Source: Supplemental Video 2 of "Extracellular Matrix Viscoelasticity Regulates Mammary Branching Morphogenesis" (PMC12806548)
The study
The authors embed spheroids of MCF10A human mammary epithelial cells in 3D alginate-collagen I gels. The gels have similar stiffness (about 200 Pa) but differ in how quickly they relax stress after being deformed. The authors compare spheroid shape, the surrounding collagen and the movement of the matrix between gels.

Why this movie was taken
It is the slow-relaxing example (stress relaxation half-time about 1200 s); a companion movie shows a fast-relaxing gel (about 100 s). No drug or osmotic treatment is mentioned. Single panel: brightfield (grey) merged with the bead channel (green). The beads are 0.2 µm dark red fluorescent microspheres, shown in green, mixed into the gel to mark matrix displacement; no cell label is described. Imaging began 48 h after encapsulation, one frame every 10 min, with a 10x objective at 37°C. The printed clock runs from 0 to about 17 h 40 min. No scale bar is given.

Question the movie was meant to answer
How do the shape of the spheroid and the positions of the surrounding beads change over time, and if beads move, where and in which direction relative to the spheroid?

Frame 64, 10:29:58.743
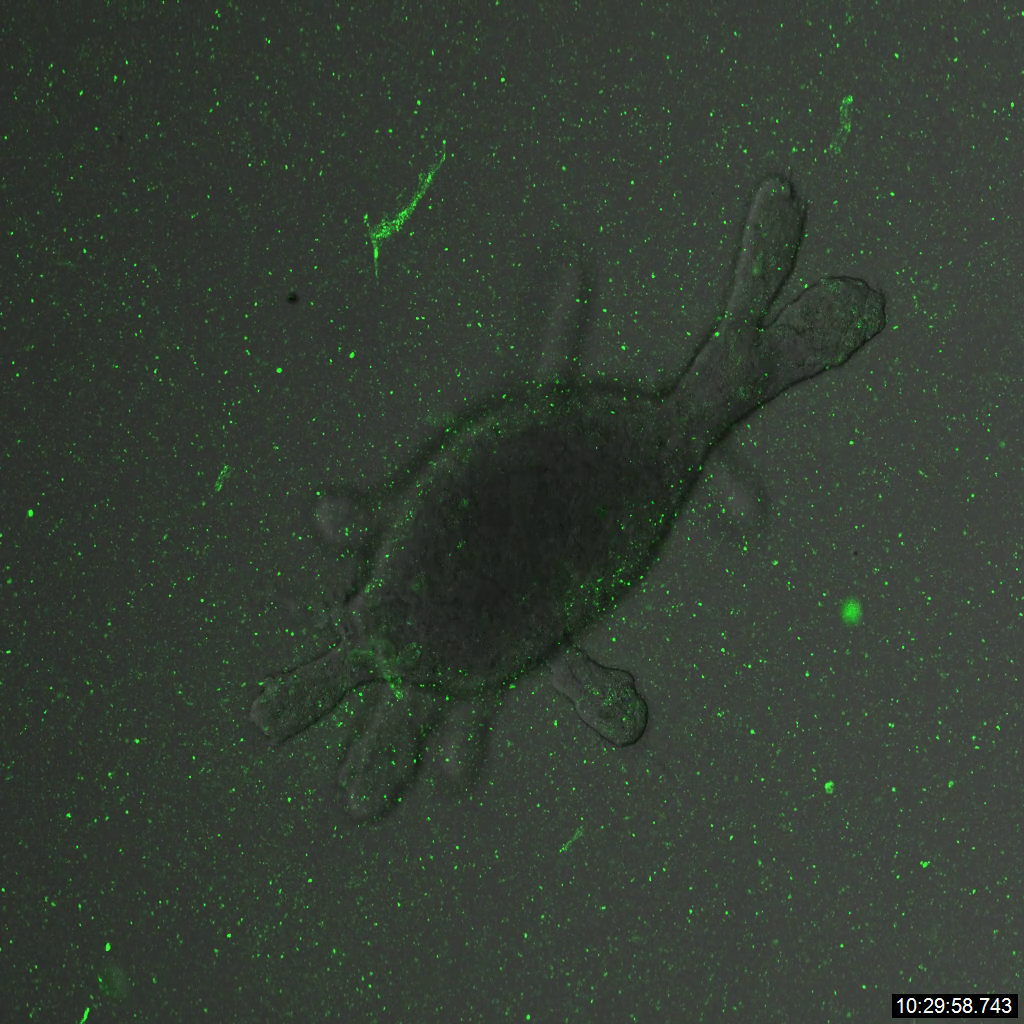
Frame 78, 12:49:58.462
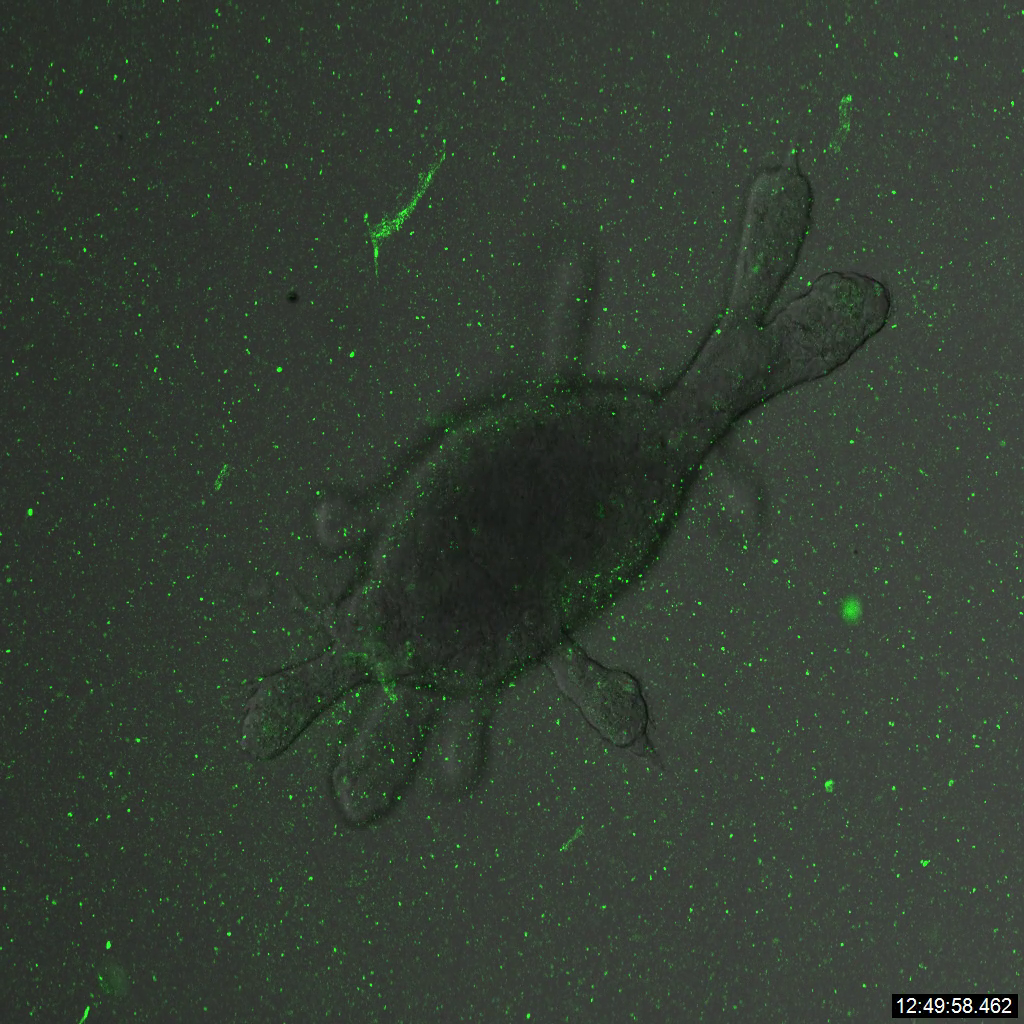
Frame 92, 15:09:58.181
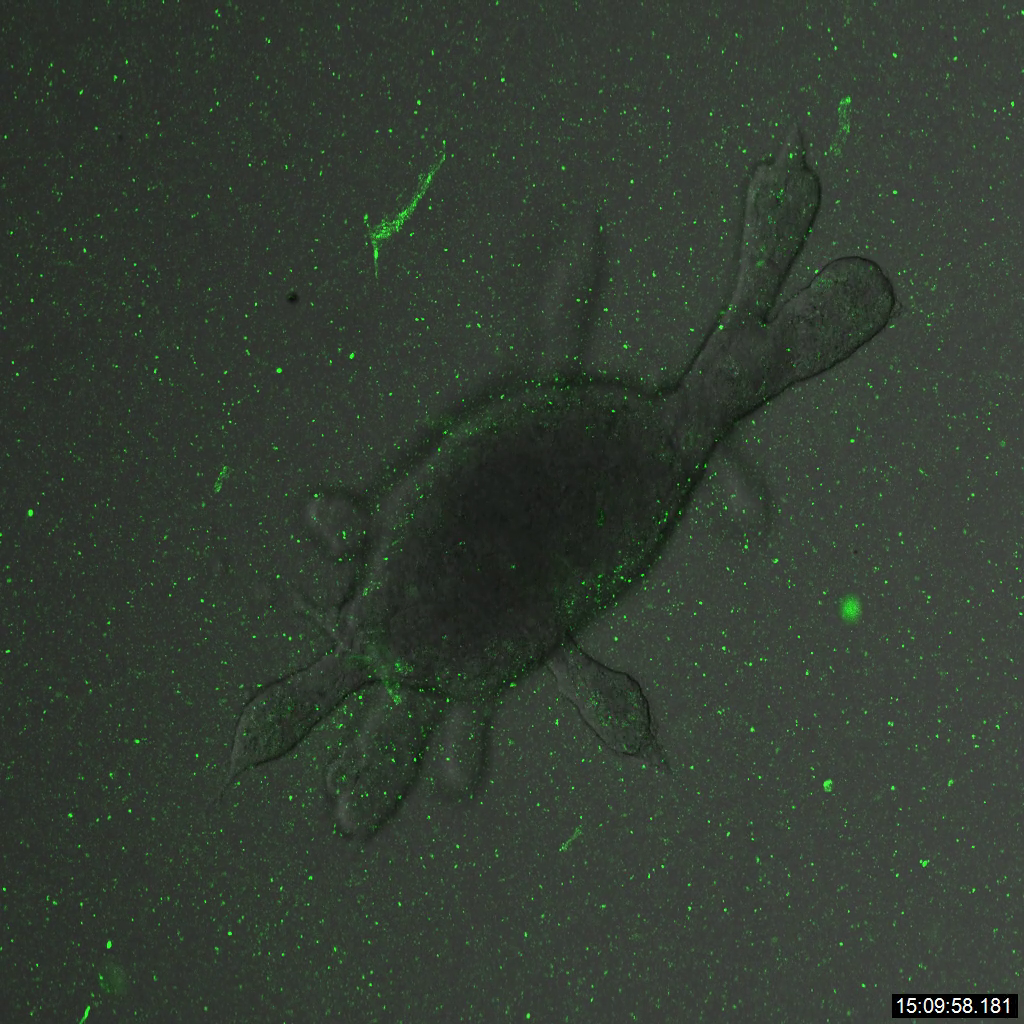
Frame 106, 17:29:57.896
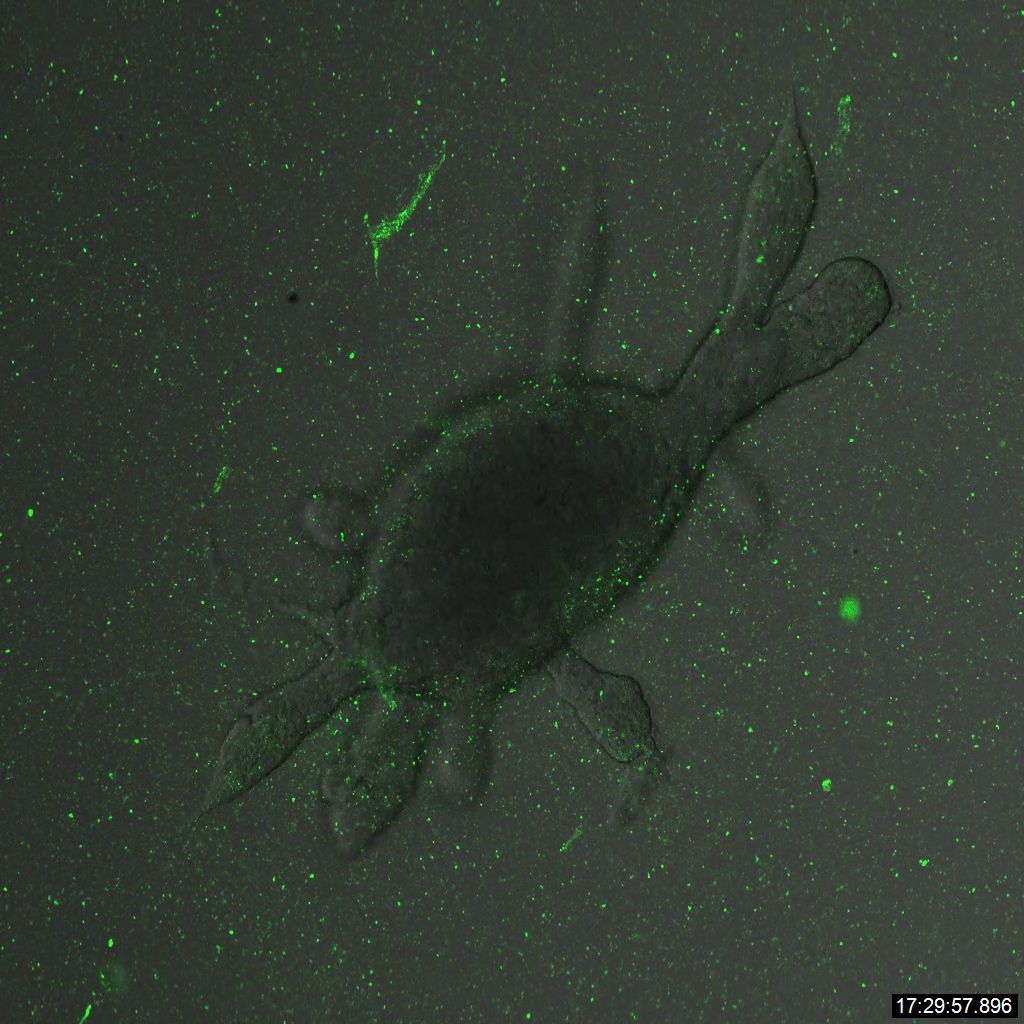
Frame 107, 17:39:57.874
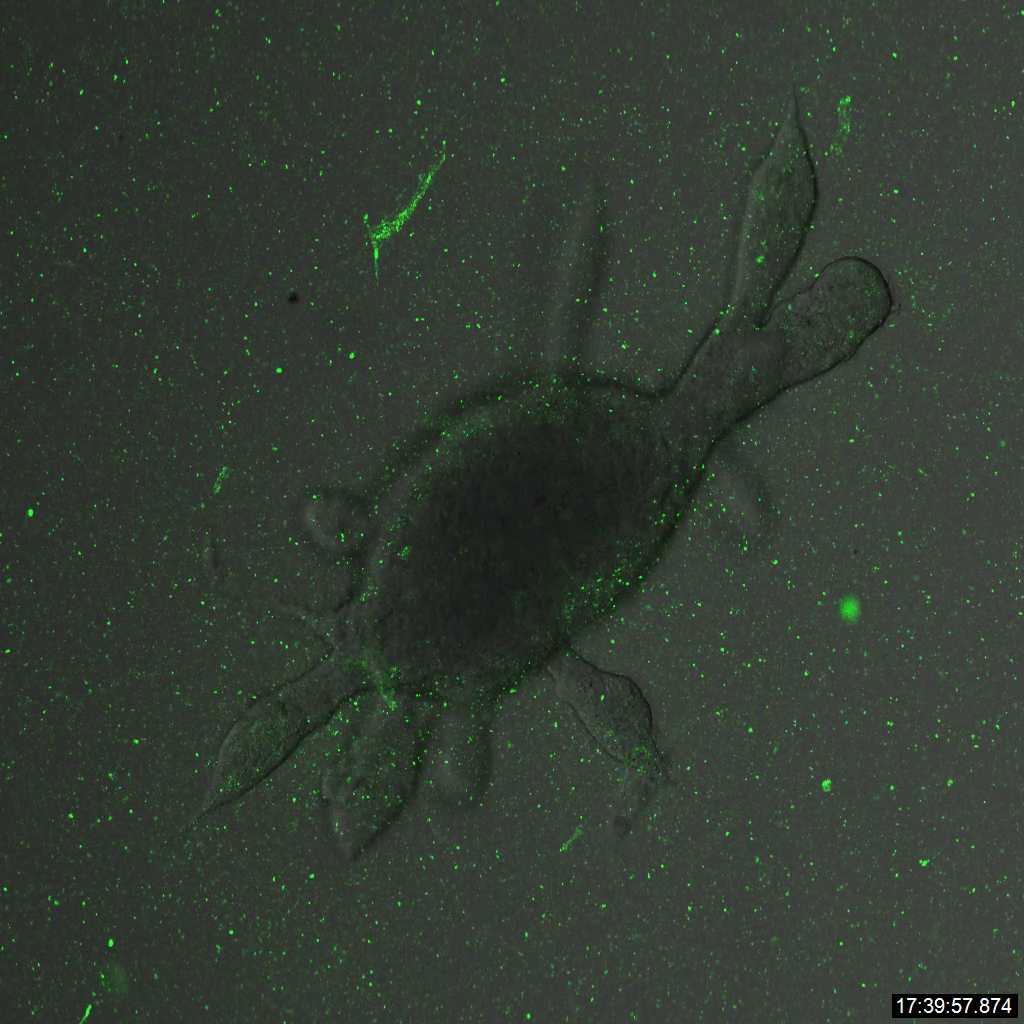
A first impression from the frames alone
The bud's tip sends out a rapid, turning, blurred outgrowth after hours of slow probing. The bud spends hours cycling a thin spike with little net advance. From about frame 99 a pale blunt lobe emerges, curves back toward the arms and gains most of its length within about an hour while the bud behind hardly moves. It is much faster than earlier advance at this site and leaves the axis of the spike. Its blurred end suggests that it leaves the focal plane. Inferences: a leader cell squeezing along a gap or collagen path opened by repeated pulling, a cell starting to leave the branch, or a large bleb. It follows a stretch of strong inward pull at this tip, so matrix preparation before a breakthrough is possible but rests on one event.

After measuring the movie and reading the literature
A stalled bud tip suddenly shoots out sideways
In one branch tip of one spheroid, hours of slow probing end when a cell-sized finger shoots out in a new direction, and about 20-30 minutes later the gel beside it starts to be dragged toward the finger's side instead of straight back toward the bud.

This is one event at one tip. What is untested comes first: no label shows a nucleus, no collagen image shows a path, and there is no second slow-gel movie.

The bud on the spheroid's lower-right flank probes the gel with a thin spike for hours. Near frame 99 a pale, blunt lobe appears beside the spike, turns down and left, and grows until the file ends. The kymograph shows a straight ramp; the tracker gives 65 px of advance in frames 99-106, while 0 of 3 control paths respond. At the scale estimated from Fig 4B that is about 35-40 um/h over 50-60 um. The two clearly readable arms advance about one pixel per frame against eight here, but thin spikes reach four to five, so the contrast with spikes is only about twofold. An automatic tracker for all tips failed. The bud was not static either: its margin moved about 40 px over the movie.

Focus, drift and repeated frames do not explain it, and the lobe is joined to the bud throughout. Seven of seven beads in its footprint stay close to their places, so it lies outside the bead plane or threads between beads. A second, round outgrowth beside it rises at frame 102 and has nearly faded by 107, perhaps a bleb or an abortive front.

The first reader suggested that pulling prepared a breakthrough. The evidence for this is weak. Strong pull occurred in two episodes and only the second was followed by a lobe, which left the pulled axis. I first read the gel motion as levelling off; that was wrong. It turned. In frames 99-107, five of five separate windows moved toward the lobe's side, mean 1.93 px, while none of 43 earlier overlapping intervals exceeded 0.59. The turn began at frames 101-102, two to three frames after the lobe. So the lobe comes first and the new pull second. That favours a force-bearing cell or cell-sized arm over a bleb, though bud movement could contribute.

The fast-gel movie shows no such event but has no spiked tips. Fig 4B displays the lobe and strong displacement there, while the text read describes only average, intermittent pulling. Mammary organoids are known to elongate discontinuously, with leader cells squeezing through pores at comparable cell speeds. This is a new case of a known kind; what is left is the order, breakout first and re-aimed pull second, to be counted over many tips.

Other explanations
1. Large cytoplasmic arm without a nucleus. For: no label, blurred end. Against: about 20 um width. About 20%.
2. Bleb. For: pale, blunt. Against: about 80 min of monotonic growth, and gel motion turning toward its side, which a bleb would not be expected to cause. Below 5% for the lobe; plausible for the round side outgrowth that fades within about 50 min.
3. Old structure coming into focus. Against: steady outward translation with stable bead focus and a simultaneous change in gel motion. Below 5%.
4. Debris. Against: joined to the bud throughout. Below 3%.
5. Cell leaving the branch. Lobe still attached at the last frame; undecidable. About 10%.
6. Start of tip bifurcation. For: two outgrowths on opposite sides of the tip. Against: the second fades. About 10%.
7. For the turned gel motion only: bud body movement or a pull from the nearby lower arms. Not excluded, but the turn starts just after the lobe and is 1.93 px against at most 0.59 in 43 earlier intervals. About 25%.
5 and 6 are possible fates of the best explanation.

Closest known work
Nearest: PMC8115695 (opened, passages), human mammary organoids in collagen. Same: discontinuous elongation, leader cells moving back and forth, beads pulled in and relaxing out, leader cells squeezing through pores, stalk-cell speeds up to 1 um/min (the lobe here is about 0.6-0.7 um/min). Differs: primary cells and pure collagen. Left as new: one timed off-axis breakout, followed 20-30 min later by a turn of the gel motion toward it, in a slow-relaxing alginate-collagen gel.
PMC6175826 (opened, passages): MDA-MB-231 cells cycle protrusions for hours, widen channels, then migrate. Differs: single cancer cells.
PMC10605924 (opened, passages): tumour spheroids extend thin 30-100 um arms (about 25 um/h) that pull collagen inward before bodies exit. Differs: cancer cells, basement membrane, arms 2-4 um wide.
PMC10112963 and PMC6627020: seen in search listings only.

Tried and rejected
My own earlier claim that the pull levels off as the lobe starts: withdrawn, it came from projecting onto the old axis. Levelling is also unspecific: the pull paused at about frames 43-75 with no outgrowth. Preparation by pulling: 1 of 2 strong-pull episodes followed by a lobe. 'Several times faster than everything else': narrowed, thin spikes reach about 4-5 px/frame. Automatic comparison of seven tips: failed, not used. Focus, drift, repeats: rejected. Debris: rejected. Gel cleared by the lobe: not seen. Bud thinning as a cell leaves: no clear change, uninformative. Similar breakouts elsewhere: the upper and lower-left arms sharpen late but on axis; faint left-flank processes come and go but were not trackable. The control in a check itself drifts about 2 px; checks subtract a median of 5-6 control regions instead.

